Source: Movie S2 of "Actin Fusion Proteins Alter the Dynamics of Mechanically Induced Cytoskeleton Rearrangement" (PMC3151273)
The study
The authors grow rat embryonic fibroblasts (REF52wt) on elastic, fibronectin-coated silicone (PDMS) membranes, stretch them cyclically along one axis, and film the actin cytoskeleton in living cells. Cells transiently express one of two fluorescent actin labels: EYFP fused directly to actin, or EGFP fused to Lifeact, a short actin-binding peptide.

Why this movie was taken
It is the EYFP-actin example; a companion movie shows EGFP-Lifeact. Grey-scale fluorescence reports EYFP-actin, including actin stress fibres. Single panel, after an opening title card. Stretch is along the x-axis (horizontal), amplitude 8%; the caption gives 4 per second, but the title card says 1 Hz. Stretching was paused for each image and z-stacks were taken with the membrane relaxed; the methods describe projecting stacks into one image and enhancing contrast. One image every 10 min over 100 min, with a printed clock. Scale bar 25 µm according to the title card.

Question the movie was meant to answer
What do the cell body and the actin stress fibres of an EYFP-actin cell do, if anything, during cyclic stretching?

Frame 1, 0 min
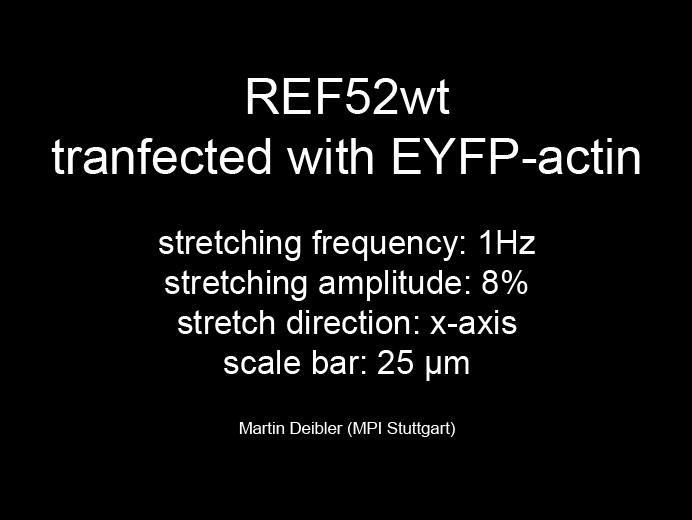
The system is a rat embryonic fibroblast held to an elastic silicone membrane by integrins bound to its fibronectin coat. Inside such cells, stress fibres, which are bundles of actin filaments crosslinked by proteins such as α-actinin and pulled on by myosin II, end at focal adhesions. The fibres therefore carry both the cell's own tension and any strain in the membrane. They look stable but are constantly renewed: filaments assemble, slide and disassemble, and adhesions grow or dissolve with load. In other work, fibroblasts under fast cyclic stretch often turn their fibres and long axis away from the stretch direction, probably because fibres along it cannot hold a steady tension.

The experiment asks whether this cell does so under 8% stretch along the horizontal axis, and whether the fibres and cell body change together. EYFP-actin joins the cell's actin pool and reports where filaments concentrate, although the fused tag could itself alter actin dynamics. Because images are taken with the membrane relaxed, lasting changes should reflect remodelling rather than momentary stretch.

The cell's state cannot yet be judged, because this frame is only the title card, which gives 1 Hz where the caption gives 4 per second. The starting fibre orientation must come from the first cell image.

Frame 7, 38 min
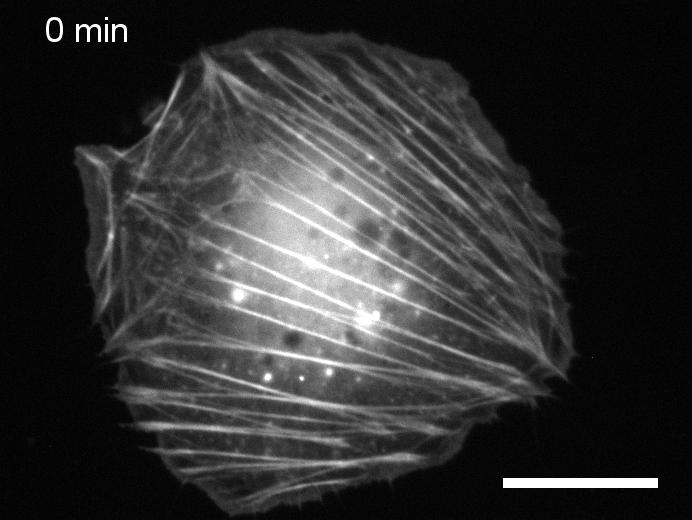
By the printed clock this is 0 min, so the cell is at its starting state and no response to stretch can be read yet. The fibroblast is well spread and almost as tall as it is wide, about 80 µm each way, so it has no clear long axis to turn. Its stress fibres, however, are already ordered: EYFP-actin marks long, straight bundles lying nearly along the stretch axis in the lower part and tilted roughly 20–45° from it through the centre and upper right. Many converge on the right-hand corner, probably at strong adhesions that anchor their tension. The lower fibres should therefore take most of the 8% strain, and the tilted ones less.

The left side differs, with a fine crossing meshwork and a bundle along the edge that runs nearly across the stretch. The diffuse central glow is probably unbundled EYFP-actin in the thick region around the nucleus. If strain drives remodelling, the lower fibres should change first.

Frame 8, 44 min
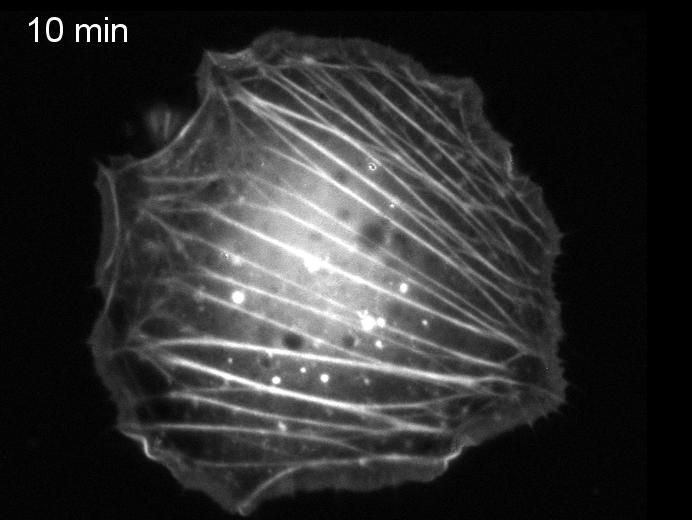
Within the first ten minutes of stretch the fibroblast remodels its fibre ends and margin, but does not yet turn its fibres. At the right-hand corner, bundles that had run almost to the cell border now stop several micrometres inside it, with a broad, faint actin sheet beyond them. This suggests that their outer adhesions released or slid inward while branched actin assembly at the edge kept the membrane spread. On the lower left, the spiky fibre tips have likewise been replaced by a smooth lamella that has advanced about 3 µm, while the left corner has drawn back by a similar distance, so the cell trades area rather than gaining it.

The lowest fibres, nearly parallel to stretch, have thinned out in number, while a few just above them look thicker, perhaps through merging. Yet bundles tilted up to 45° lose a roughly similar share of their length, and the sharpest clearing is at the left, where the crossing meshwork thins and a steep bundle running mostly across the stretch gives way to a curved edge arc. This does not support my prediction that the most strained fibres change first. Surviving bundles keep nearly their original angles and the cell remains rounded. Without an unstretched control, ordinary turnover could contribute.

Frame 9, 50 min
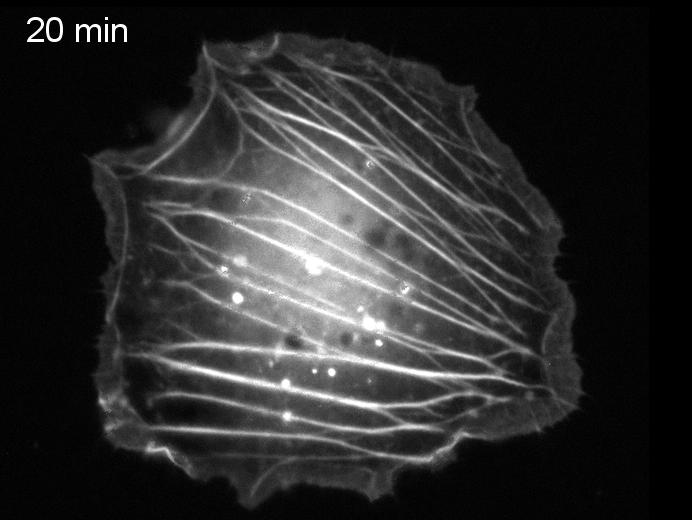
The fibroblast is consolidating its actin into fewer, more distinct stress fibres while its rim protrudes in some places and retracts in others, and it still shows no turning. The fine crossing meshwork along the left side has largely cleared, and bundles there now end in sharp forks well inside the edge. Forks and bends could form when neighbouring fibres zip together through myosin II and α-actinin, or when a lost anchorage leaves a fibre held by a side branch. The tilted upper-right array is also sparser.

Near the stretch axis, the thin lowest fibre has faded, but the thicker bundles just above persist at almost the same angle. This again weakens my prediction that strain along the fibre decides which go first; thick, well-anchored bundles may simply resist longer.

The faint lamella at the right-hand corner has advanced about 2–3 µm, and new actin-rich ruffles mark a lower-left margin that has pushed out about 3 µm, consistent with local branched actin assembly. The bottom edge, by contrast, has drawn in by about 3 µm, so total area hardly changes. The margin is active, but the cell body gains no clear new axis.

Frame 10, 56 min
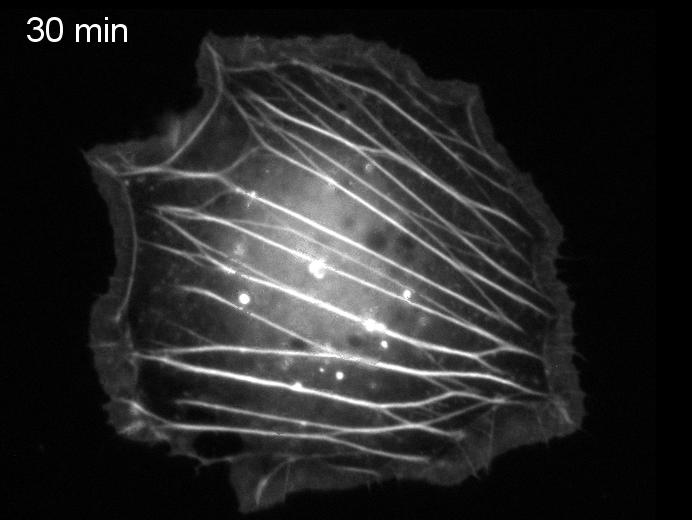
The fibroblast is pulling its remaining stress fibres into a straighter, linked network rather than turning them. At the upper left, a loose curved strand has become a kinked branch joining the edge bundle to two central fibres, a shape expected when myosin tension balances at junctions. The long tilted fibre below it has lost its bow and become more distinct, and a new strand on the left now reaches the edge arc.

Near the stretch axis, one lower fibre has lost its hooked left end and now stops about 3 µm further in, probably after its anchorage failed. Its lower neighbour instead joins a bundle at the lower-left margin. Fate therefore seems to depend on anchorage as well as angle.

Along the lower right, a lamella has pushed out roughly 4–5 µm into the former concavity, probably by branched actin assembly. At the lower left the lamella has instead drawn back by about 3 µm and opened into a hole, bridged on its outer side by a thin strand. Protrusion and retraction balance, so the cell neither spreads nor gains a new axis.

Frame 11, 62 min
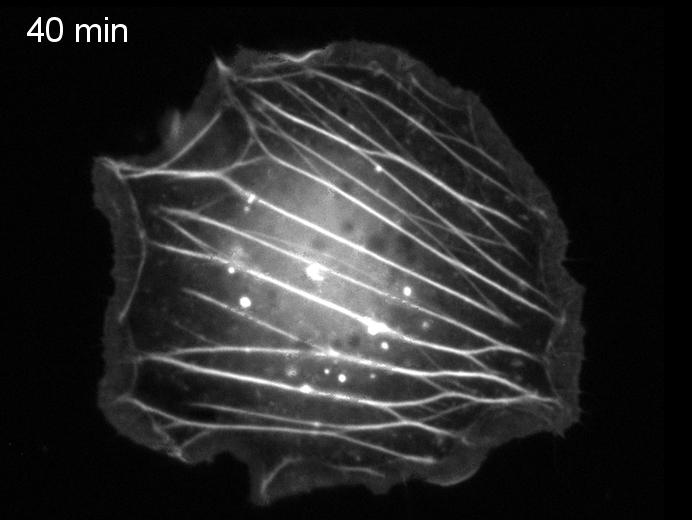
The fibroblast, whose area had held steady while its rim was reshaped, now loses about 1–2% of it, and its remaining stress fibres are tightening. The margin draws back about 2–4 µm at the top corner, beside the left corner, at the lower spike and at parts of the lower right, while actin-rich folds at the top suggest ruffling. The hole in the lower-left lamella has closed, so protrusion continues locally.

On the left, a forked strand has become one straighter, stronger fibre, and the edge arc bends inward where it meets it, as expected if myosin tension is transmitted there. The crossing strand beside it has thinned. The lowest bundle now splits into branches toward the lower-left margin, probably spreading its load over several adhesions.

The upper-left edge bundle, nearly across the stretch, has lost its upper end. Orientation alone therefore does not protect a fibre. The near-axial bundles persist at almost unchanged angles, so neither fibres nor cell have turned.

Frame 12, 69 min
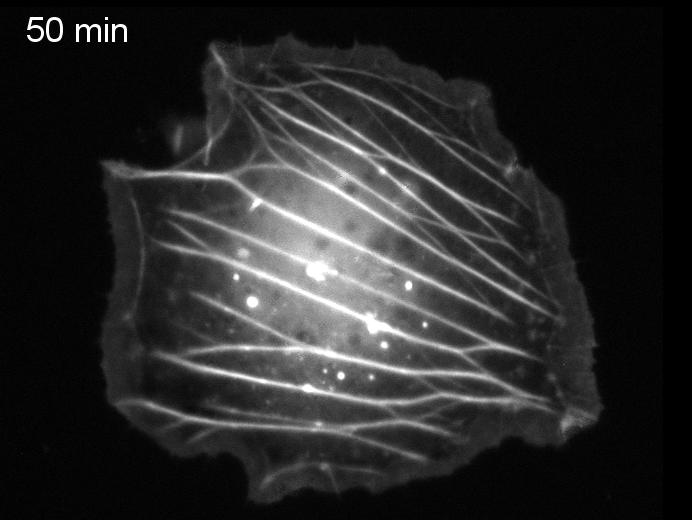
The fibroblast is shifting load between anchorages at its upper left rather than turning its fibres. The long central fibre was tied mainly to the top corner by a straight strand. That strand has thinned, while the side branch to the left corner now flows smoothly into the fibre as a curved, more distinct bundle. Probably tension has moved to the stronger left anchorage, and myosin pull has smoothed the kink. This brings that end of the fibre closer to the stretch axis, the opposite of turning away.

The nearby lamella in the concavity has withdrawn by about 2–3 µm, while the margin below the top corner has pushed outward. The weakened edge bundle has moved inward into a fine arc. The blurred patch outside the margin here has lain beside the cell since the first image, so it is probably debris rather than material the retracting edge left behind.

On the right the lamella advances by 2–3 µm, and the cell regains part of the area it had just lost. The lower near-axial bundles keep their angles, though their left ends have pulled in slightly. The cell remains rounded.

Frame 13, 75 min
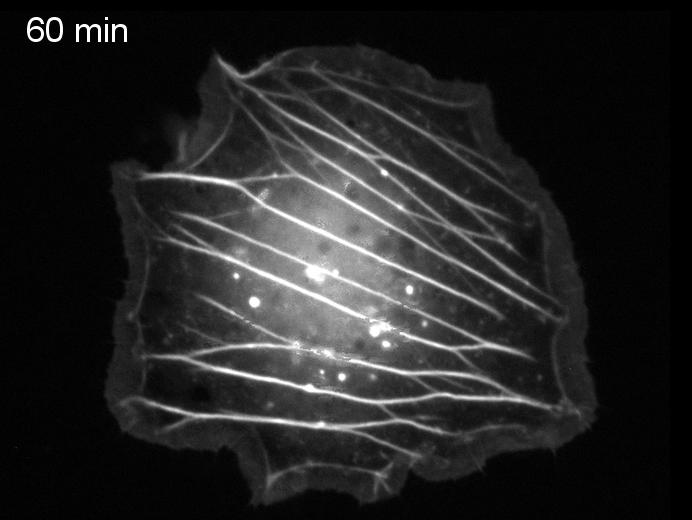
The fibroblast is gathering its border into contractile arcs slung between anchor points, while its interior stress fibres keep their angles. Retraction now far outweighs protrusion, and the cell gives up about 2% of its area in these ten minutes. Thin EYFP-actin arcs line the right margin, meeting at points where fibres end. The left edge arc is more continuous, and the one in the lower spike is sharper. Inward curvature between cusps suggests myosin tension acting against adhesions. Near the top corner a strong arc borders a margin newly withdrawn by nearly 4 µm.

The left-corner bundle now ends about 6 µm further inside the cell, so I probably overstated that anchorage's strength. One of its two branches remains thick, but the other has thinned and kinked where it meets a strand from the top corner, so the load shift I proposed did not last. At the right-hand corner the actin-rich tip has also faded.

Jagged breaks in the central fibres look like projection artefacts, since both sides stay aligned. The near-axial bundles persist, without turning or elongation of the cell.

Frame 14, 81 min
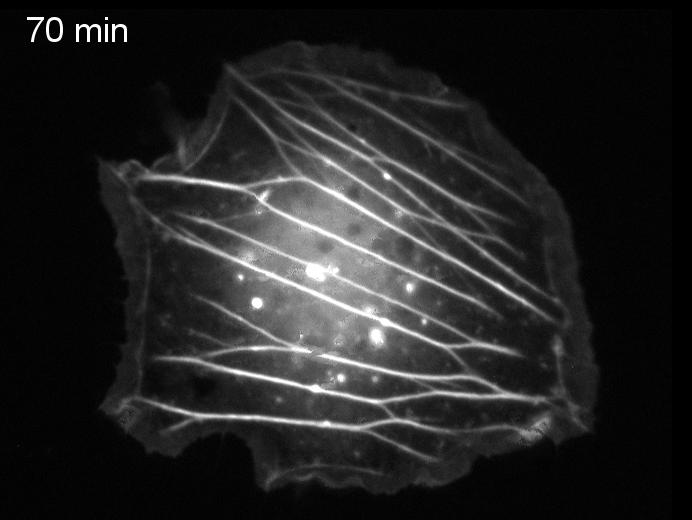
The fibroblast is redistributing tension among linked stress fibres and protruding where margin anchors let go, still without turning. In the lower spike, the actin-rich node at the arc's right end has disappeared, the arc has faded, and lamella now fills the adjoining notch. At the top, the strong arc has dispersed and the margin bulges outward again. Probably lost anchorage relaxed these arcs and let branched actin push the edge forward.

The left margin instead bends inward between sharper corners, and the bay at the lower left widens by about 3 µm. The thinned, kinked left branch is again thick and smooth, so load there probably fluctuates rather than shifting for good. Below it, another fibre now runs continuously to the left corner.

The paired near-axial bundles keep their angles, and their ends move by no more than about 1 µm. The upper one, however, has dimmed just beside the fork where it joins its neighbour, as if that arm carried less load. Beside their right end, a dense actin patch has appeared, probably a ruffle. One formerly jagged central fibre is continuous, supporting the artefact reading.

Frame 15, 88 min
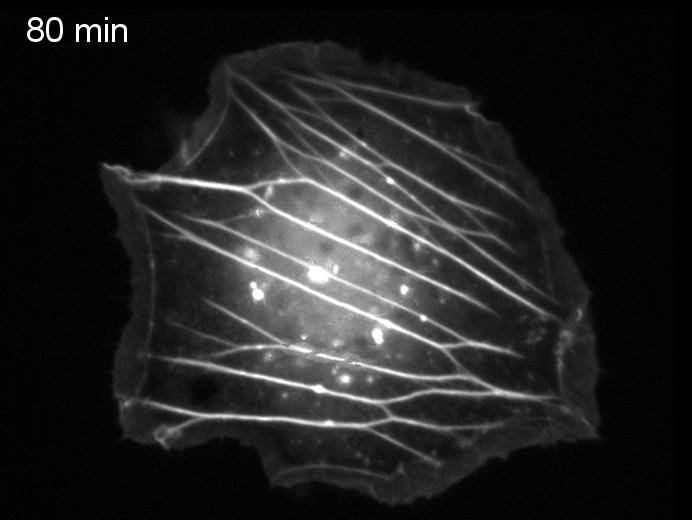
The fibroblast keeps its stress fibre angles while swapping anchorage at the fibre ends and reshaping its border around them, so neither fibres nor cell body have turned after 80 min. Even the near-axial fibres are not fixed: the upper of the paired bundles has come away from its lower neighbour at their left fork, leaving a thin, dimmer arm that ends inside the cell. The lower one stays straight and thick and still runs almost to the edge arc, so it probably now holds that anchorage alone.

At the lower right, the dense actin patch has vanished, supporting a transient ruffle. The lowest bundle's tip beside it has faded back by about 4 µm, while its left branch now meets a new actin-rich corner. At the left corner, the thick bundle again reaches the tip, probably through renewed adhesion, so its withdrawal did not last.

The top strand has lost its link to the top corner, yet its other end now sits at a sharp cusp with the margin withdrawn beside it, as expected if it carries tension. The lower-left margin retracts about 3 µm, while lamella advances by a similar distance along the bottom edge.

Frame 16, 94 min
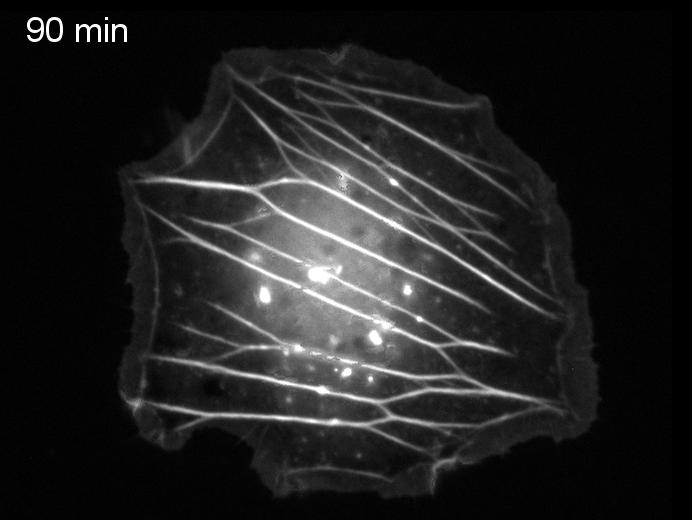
The fibroblast is again trading end anchorages while its interior stress fibres hold their angles. At the left corner the margin has drawn in by about 3 µm, the folded actin tip is gone, and the thick bundle ends at a blunter corner with its fork shifted slightly inward. This suggests the adhesion slid or partly released under myosin pull, so the renewed adhesion I inferred last time was brief. The bundle stays straight, so it probably still bears tension.

At the lower left, the actin-rich corner has dispersed and its branch stops short, while actin now concentrates where the neighbouring branch meets the margin. At the lower right, the lowest bundle gains a clearer curved link to the near-axial fibre above, perhaps offsetting its faded end. Below it the lamella has withdrawn about 2–3 µm, leaving an actin-rich fold, as the lower spike widens leftward.

Neither the near-axial fibres nor the rounded cell has turned.

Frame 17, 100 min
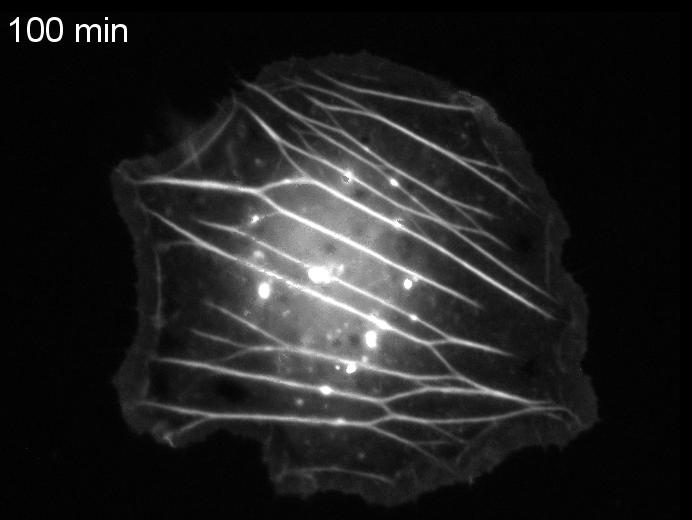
By the last image, after 100 min, the fibroblast is still remodelling its margin and fibre anchorages, but neither its stress fibres nor its rounded body has turned away from stretch. The top corner has drawn in by roughly 3–5 µm and lost its lamella, so strands now end at a frayed border, probably because myosin pull dragged or released their adhesions. The left margin bows in further between its corners, and the lower spike loses its left flank. At the lower right, by contrast, the actin-rich fold has gone and a smooth lamella fills the notch, supporting transient retraction followed by branched actin protrusion.

Inside, one fine side strand joining two central fibres has largely faded, and the detached arm of the upper near-axial bundle is fainter still, while the forked network and other near-axial bundles keep their angles.

My expectation that the most strained fibres would go first has failed: since the start, fibres tilted more than 30° have lost roughly half their length, and those near the stretch axis only about a quarter. Strong crosslinking or firm anchorage of the thick near-axial bundles, or slow turnover perhaps altered by the EYFP-actin label, could explain this; one cell cannot decide.

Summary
The fibroblast balances myosin tension in its stress fibres against adhesions to the stretched membrane, while its rim protrudes and retracts, the protrusion probably by branched actin assembly. At the start (printed 0 min), it was rounded, about 80 µm across, with EYFP-actin bundles near the stretch axis below and tilted roughly 20–45° above. By 10–20 min it had lost fine lower fibres, much of the left meshwork and some outer fibre ends, leaving fewer distinct bundles while lamella advanced in some places and withdrew in others. From 30–50 min, curved strands straightened and forked as tension probably passed between anchorages, such as into the left-corner bundle. From 60–100 min, the margin alternated between inward-curving arcs and fresh lamella, while fibre ends gained or lost reach to the edge. Area held near 4,700 µm² for 30 min, then fell by about 8% as the top and left borders drew in. Thick near-axial bundles mostly survived, although one came away from its neighbour at a fork after 70 min; more steeply tilted fibres were lost most, the opposite of losing the most strained first.

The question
In this cell, neither the body nor the stress fibres turned away from stretch in 100 min. The mean fibre angle went from about 25° to 21° from the stretch axis, slightly toward it. The lower bundles stayed near 8–10°, and the body ended only about 1.1 times longer than wide, along its own fibres. In the companion movie, an EGFP-Lifeact cell under the same stated 8% stretch turned its fibres from about 20° to 78° within 100 min and lengthened across the stretch. Cells stretched at 1 Hz or faster usually turn in this way (PMC2930005). So the contrast fits an EYFP-actin effect, and actin-GFP does stiffen stem cells where Lifeact does not (PMC4769141). The movie answers clearly for this cell, but only partly in general: it is one cell per label, with different starting shapes, and no unstretched or unlabelled cell. The frequency is inconsistently stated, 4 per second in the caption but 1 Hz on both title cards.

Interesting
1. Fibre forks drift inward. From 50 to 100 min, relative to specks on the substrate, the left-corner fork moved about 4 µm and a fork near the right end of a central fibre about 7 µm toward the cell centre. Contraction, or assembly at adhesions, could feed fibres inward. I am fairly sure of the motion and unsure of the cause. Photobleached marks, with paxillin imaging and myosin inhibition, could test it.

2. The upper fibre array ends closer to the stretch axis: its mean tilt falls from about 37° to 26°. Fibres tilted more than 30° lost roughly half their length over the whole cell, while near-axial ones lost about a quarter. Selective loss or re-anchoring could locally outweigh strain avoidance. I am fairly sure of the trend and unsure of the cause, because single fibres cannot be followed throughout; faster imaging with and without stretch would help.

3. Bright spots do not all move with the substrate. Between 20 and 100 min, after removing field drift, one on a lower near-axial fibre shifted about 3 µm rightward while the central cluster near the nucleus shifted about 2 µm the other way. They may be EYFP-actin aggregates or vesicles, the first perhaps carried with its fibre. Confidence is moderate for motion, low for identity. Phalloidin and organelle dyes, plus minute-scale tracking, could distinguish these.

